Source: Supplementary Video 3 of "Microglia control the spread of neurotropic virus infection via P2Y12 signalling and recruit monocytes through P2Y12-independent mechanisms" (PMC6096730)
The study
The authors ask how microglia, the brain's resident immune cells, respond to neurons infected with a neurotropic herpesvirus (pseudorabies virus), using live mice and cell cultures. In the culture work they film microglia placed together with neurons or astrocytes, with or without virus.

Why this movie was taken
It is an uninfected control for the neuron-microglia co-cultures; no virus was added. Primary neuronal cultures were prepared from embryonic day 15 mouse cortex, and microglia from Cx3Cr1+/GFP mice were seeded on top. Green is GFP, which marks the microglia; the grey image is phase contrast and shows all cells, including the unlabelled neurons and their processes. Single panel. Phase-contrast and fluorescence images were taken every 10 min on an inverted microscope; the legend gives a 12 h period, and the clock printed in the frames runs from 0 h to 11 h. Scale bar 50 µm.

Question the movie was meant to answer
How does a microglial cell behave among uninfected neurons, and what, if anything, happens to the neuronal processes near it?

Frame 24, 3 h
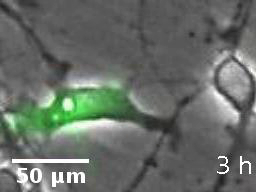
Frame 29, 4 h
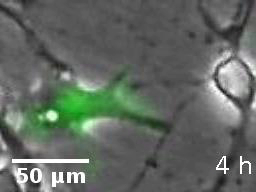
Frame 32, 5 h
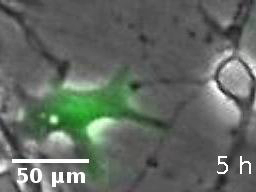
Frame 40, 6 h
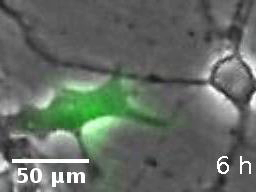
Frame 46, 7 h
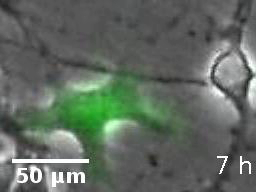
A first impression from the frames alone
The vacuole starts to shrink when the microglia switches from compact and bipolar to flat and branched. In the frames, the inclusion stays near 7 µm for about 4 h. It shrinks stepwise after the abrupt spreading at frame 29, to about 3 µm by frame 38, and is barely detectable at frame 40. On these rough diameters, about nine tenths of its volume is lost. The notes treat the spreading and the shrinkage as separate events. In other macrophages, vacuole fluid loss returns membrane and supports surveillance. I infer a link here: vacuole resolution may supply membrane or volume for the new finger and underside arm, or flattening may trigger the fluid loss. This is one cell and one coincidence.

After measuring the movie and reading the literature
A microglia's bubble shrank as it changed shape
In one of one filmed microglial cell, a large clear bubble stayed the same size for over four and a half hours and then lost about half its volume in ten minutes during an abrupt change from elongated to branched; whether one caused the other is untested, and a second microglia in another movie lost a similar bubble without visibly reshaping.

The tests that would show a link between vacuole and shape (many cells, faster sampling, a fluid dye, z-stacks, an efflux block) cannot be run on these files, and the one comparison available came out against an obligatory link. What follows is one event in one cell.

The microglia in this uninfected control carries a large phase-bright inclusion. It is steady at 7.4 ± 0.3 µm for 28 frames, nearly unchanged at frame 29, and 5.6 µm at 30, a loss of more than half its volume in 10 min. By 33-37 about a quarter or less remains, and it is gone by eye at 40. The observation is real; 'nine tenths' is near the limit of a 10x/0.25 lens. Focus does not explain the shrinkage: the inclusion narrowed while its peak stayed bright, static structures stayed sharp and the stage was still. The last fading may include focus.

The shape change has two steps. At frame 24 the body darkens in phase and GFP drops; the vacuole does not respond for 50-60 min. At 29-31 the body darkens further, the underside arm appears and aspect ratio falls from 2.6 to 1.2. The footprint grows little, so this is reshaping more than spreading. Body level and arm signal change at 29, one frame before the vacuole; aspect ratio changes with it at 30; area changes after it at 31. Ten-minute sampling cannot settle the order. The vacuole is also carried about 9 µm at 28-30.

By inference its membrane is only about 4% of the two cell faces, so it is not needed as a supply, though local use in one arm is not excluded. Flattening as a trigger remains possible. Against a tight bond, a flattened microglia in Video 10 had an inclusion that grew, shrank, partly regrew and vanished with no shape switch seen, a spot later returning; that culture was infected and focus may contribute. Fig 3a shows a bright spot in our flat cell again at 21 h. Three other movies were no test.

The paper shows the inclusion in Fig 3a without discussing it in the parts read; Supplementary Fig 3 was not opened. Vacuole shrinkage by ion and water exit is known in macrophages (PMC9203271), and blocking it reduces surveillance (PMC9630563).

Verdict: coincidence confirmed in 1 of 1 cell; cause untested. Most likely ordinary vacuole resolution during a general rearrangement of the cell.

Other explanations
1. Vacuole supplies membrane or volume for the arms (the reader's first direction), about 8%, 0 direct tests. Against: body darkening and arm signal at frame 29 with the vacuole nearly full-size; first step 50-60 min earlier. Inferred budget: about 170 µm² of membrane, about 4% of two faces of a 2,300 µm² cell. For: aspect ratio changes with the vacuole at 30 and area after it at 31; the underside arm alone has a similar area by eye, so local supply is not excluded.
2. Shape change triggers fluid loss (the reader's second direction), about 18%. For: order 29 then 30 in two of four shape measures; vacuole displaced at 28-30. Against: step 1 gave no shrinkage in this cell; in Video 10 (1 cell) an inclusion went from about 3.3 to 5.5 and back to about 3.3 µm, rose again to about 4, and vanished near frame 46 with no shape switch seen (values are the a check figures rescaled by about 5). Limits of that counter-case: infected astroglial-type culture, cell identity from the legend, flatness by eye, and the bright spot returned at 53, so focus may contribute. Fig 3a at 21 h also shows a bright spot in our flat cell, possibly a different inclusion.
3. Focus or z-shift: about 5% for the shrinkage; maybe 25% for the last fading at 38-40. Against: width falls with peak held, other structures sharp.
4. Optical effect of a thinner cell around an unchanged vacuole: about 4%. For: phase level changes at the same time. Against: a rigid sphere would not keep narrowing from 5.6 to about 4.3 µm after the cell had thinned (inference).

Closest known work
Nearest opened: PMC9203271 (keyword passages): macrophage macropinosomes shrink by Na+ and Cl- exit with water. Same: shrinkage of a large vacuole in a macrophage-type cell. Left as new: only its timing against a shape change, in 1 microglia.
PMC9630563 (keyword passages): review reporting that a two-pore channel inhibitor suppresses macropinosome resolution and immune surveillance by peritoneal macrophages (Freeman et al. 2020). Same: vacuole resolution linked to surveillance. Differs: drug effect, no single-cell timing. Freeman 2020 (PMC8118712) was tried and not available.
PMC13250125 (keyword passages): microglial gastrosome size follows neuron engulfment, and lipid-loaded gastrosomes accompany an amoeboid shape. Differs: no timed shrinkage with branching in the passages read.
PMC7820182: opening only, not opened. PMC9674339: opened for keywords, no match.

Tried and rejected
A first scale estimate (88 px) was wrong and corrected to 77 px. Gaussian fits ran to zero background for the large inclusion and overstate its size, but show the same fall. Tracker values from frame 39 on are not the inclusion. The search for later vacuoles mostly picked the halo below the cell and shows nothing either way; at frame 70 it picked a bright patch at the upper left, near the cell edge, of unknown nature. The printed scale in the Video 10 measurement was wrong (multiply by about 5), and misses at frames 20, 22, 23 were ignored. Fission of the vacuole was considered; the satellite dot predates it but small daughters below resolution cannot be excluded. Video 6 was too coarse. Literature searches gave no paper timing vacuole shrinkage to microglial branching; they match words in titles and abstracts only.

